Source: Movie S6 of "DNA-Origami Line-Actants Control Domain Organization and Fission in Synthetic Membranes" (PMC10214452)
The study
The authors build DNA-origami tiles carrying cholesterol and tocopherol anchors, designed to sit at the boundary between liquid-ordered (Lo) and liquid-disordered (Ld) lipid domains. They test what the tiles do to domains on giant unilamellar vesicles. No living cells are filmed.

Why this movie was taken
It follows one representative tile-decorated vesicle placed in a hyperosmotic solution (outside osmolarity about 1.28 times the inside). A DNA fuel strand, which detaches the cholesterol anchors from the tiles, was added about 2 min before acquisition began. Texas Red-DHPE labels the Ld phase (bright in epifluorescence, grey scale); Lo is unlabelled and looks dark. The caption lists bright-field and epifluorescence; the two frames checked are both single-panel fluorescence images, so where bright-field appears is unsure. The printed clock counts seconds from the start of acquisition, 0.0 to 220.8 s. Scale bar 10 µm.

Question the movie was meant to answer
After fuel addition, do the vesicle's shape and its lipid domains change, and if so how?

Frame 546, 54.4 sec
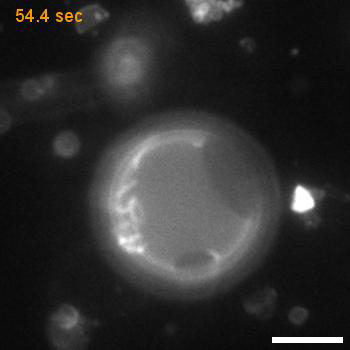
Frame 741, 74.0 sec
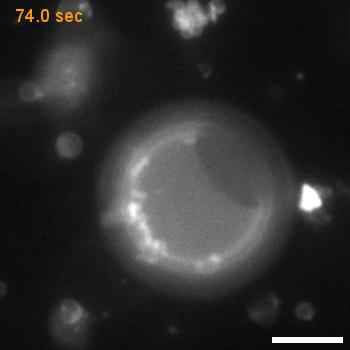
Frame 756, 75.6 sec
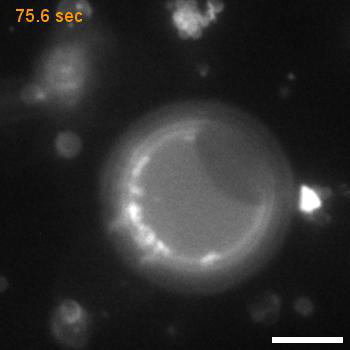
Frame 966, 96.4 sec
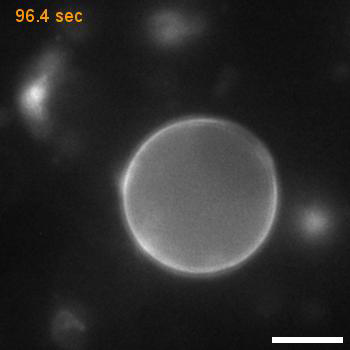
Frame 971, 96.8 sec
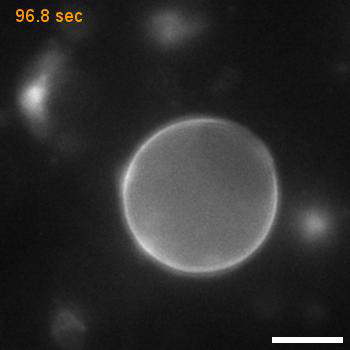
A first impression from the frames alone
The small Lo domain closes toward a bud while the larger one stays an open lobe. Seen: the small dye-poor oval (6-7 µm) shrinks along the rim from about 55 s and is gone by about 72 s, with Texas Red-labelled Ld membrane continuous across its site. A dye-poor round body of about 5 µm then sits there in every bright-field window (97-111 s and 140-155 s). The large domain's border stays 12-14 µm wide to the end. Established: line energy grows with domain perimeter, so in simple theory with free area the larger domain should gain more from closing. Inference: something other than line energy selects the domain. Candidates are the spare area and volume change needed to close a large cap, uneven tile loss between the two borders, or an Ld fold already present at the small border. Depth and rolling of the vesicle limit confidence that closure is complete.

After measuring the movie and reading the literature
Small lipid patch buds off; large stays
On one filmed artificial vesicle the smaller of two bulging lipid patches closed into a ball beside it while the larger stayed open, as the source figure already draws and as simple volume geometry would allow.

Not tested, and not testable here: vesicle volume, the large domain's true area, tile occupancy, and any population. Everything below rests on one vesicle.

The vesicle carries two dye-poor (Lo) patches. In bright field at 20-26 s both bulge: a small dome at the bottom and a wide lobe at the right. In fluorescence the small patch is about 5.5 µm wide until about 45 s, 4.8 µm at 54.5 s, and gone by 72.5 s. It is never detected again, including in stretches later refocused where the large patch is sharp. Over the same frames the large patch's opening stays 12.6-14.0 µm, and it is 13.1 µm at the end. A ball then sits at the small patch's site in both later bright-field windows.

Rolling out of view is unlikely. It would squash the patch across the rim, not remove its width along the rim, and the ball keeps the expected angle to the lobe. The dome's area would make a 4.7-5.3 µm sphere; the ball's dark ring gives 3.9-4.5 µm, a rough match only. Whether the neck was cut, as the authors say, or is closed but tethered cannot be seen.

Why the small one? With free area, line energy would favour the large patch, so the reader's puzzle is fair. But spare area is limited. In sphere geometry a 5% patch needs an osmolarity ratio near 1.07 to close, a large one perhaps 1.11-1.22, both 1.19-1.31; nominal is 1.28. I infer that spare area, with the dome's head start, selected the small patch, while line energy drove the closure: about 60%. Two things count against it. The nominal ratio could close the large patch alone, and the lobe still bulges 1.3 µm at 145 s, so the spare area was not all used. Membrane stored in the bright tangles, as in Fig. S16, would help but was not measured.

Little is new. Figure 6c uses these frames, arrows the small patch, and draws the large lobe staying with the parent. The text says 1.28 is insufficient for quasi-hemispherical domains. Dreher et al. 2021 derived and measured that unequal domains divide at lower ratios; Lipowsky 2024 gives the geometry. Movie S7 shows another small Lo bud closing, 1 of 1, but no size comparison. What is left is a side-by-side instance on one vesicle and a small correction: the large lobe does not stay as flat as the schematic. Low interest.

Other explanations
1. Head start: the small dome was steeper than the lobe already at 20 s and simply finished first. For: visible. Against: partly the same geometry at an earlier stage. About 20% as independent main cause.
2. Uneven tile loss between the two borders. For: fuel acts over minutes. Against: nothing; tiles are unlabelled here, so untested. About 10%.
3. Ld fold at the small border triggers closure. For: a bright spot sits on its edge from 5 s and remains at the closing point. Against: width barely changed for about 40 s with the spot present. Not tested further. About 7%.
4. Rolled out of view, or an unconnected vesicle. For: the domain centre moves outward from 7.4 to 9.1 µm (partly a centre-fit shift) and focus drifts slightly after 61 s. Against: foreshortening does not remove width along the rim; the large opening is unchanged; the domain does not return; dome and ball lie at matching angles to the lobe (about 100 deg before in both channels, about 130-140 deg at and after closure). About 3%.
Not a selector but open: complete scission versus a closed tethered neck. The ball stays put to 155 s, so the movie does not decide.

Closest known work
PMC8252472, Dreher et al. 2021 (opened by passages), nearest: same principle, that unequal domains need a lower osmolarity ratio (symmetric 1.41) and divide sooner. Differs: one Lo and one Ld domain per vesicle, compared across vesicles. Left as new: only a side-by-side instance on one vesicle, n = 1.
PMC10214452 (source, opened): same event, drawn; choice of domain not explained in words.
PMC10784401, Lipowsky 2024 (opened by passages): theory of bud geometry set by area fraction and reduced volume, including a 5.9% domain and vesicles with more than two domains.
PMC6096984, PMC10859933: search listing only, not opened.

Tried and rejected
Fixed-threshold segmentation of the small domain leaked through the dim rim; replaced by basin filling, which has isolated dips early on. Large-domain chords from an outline fit were unstable, up to 18 µm, because debris pulled the centre; replaced by a centre-free opening, which agrees with the well-centred frames. The concavity area in a check depends on focus and is not used. One bud fit (frame 1085, 2.2 px residual) is ignored. Keyword searches found no within-vesicle size order, which is not proof of absence.

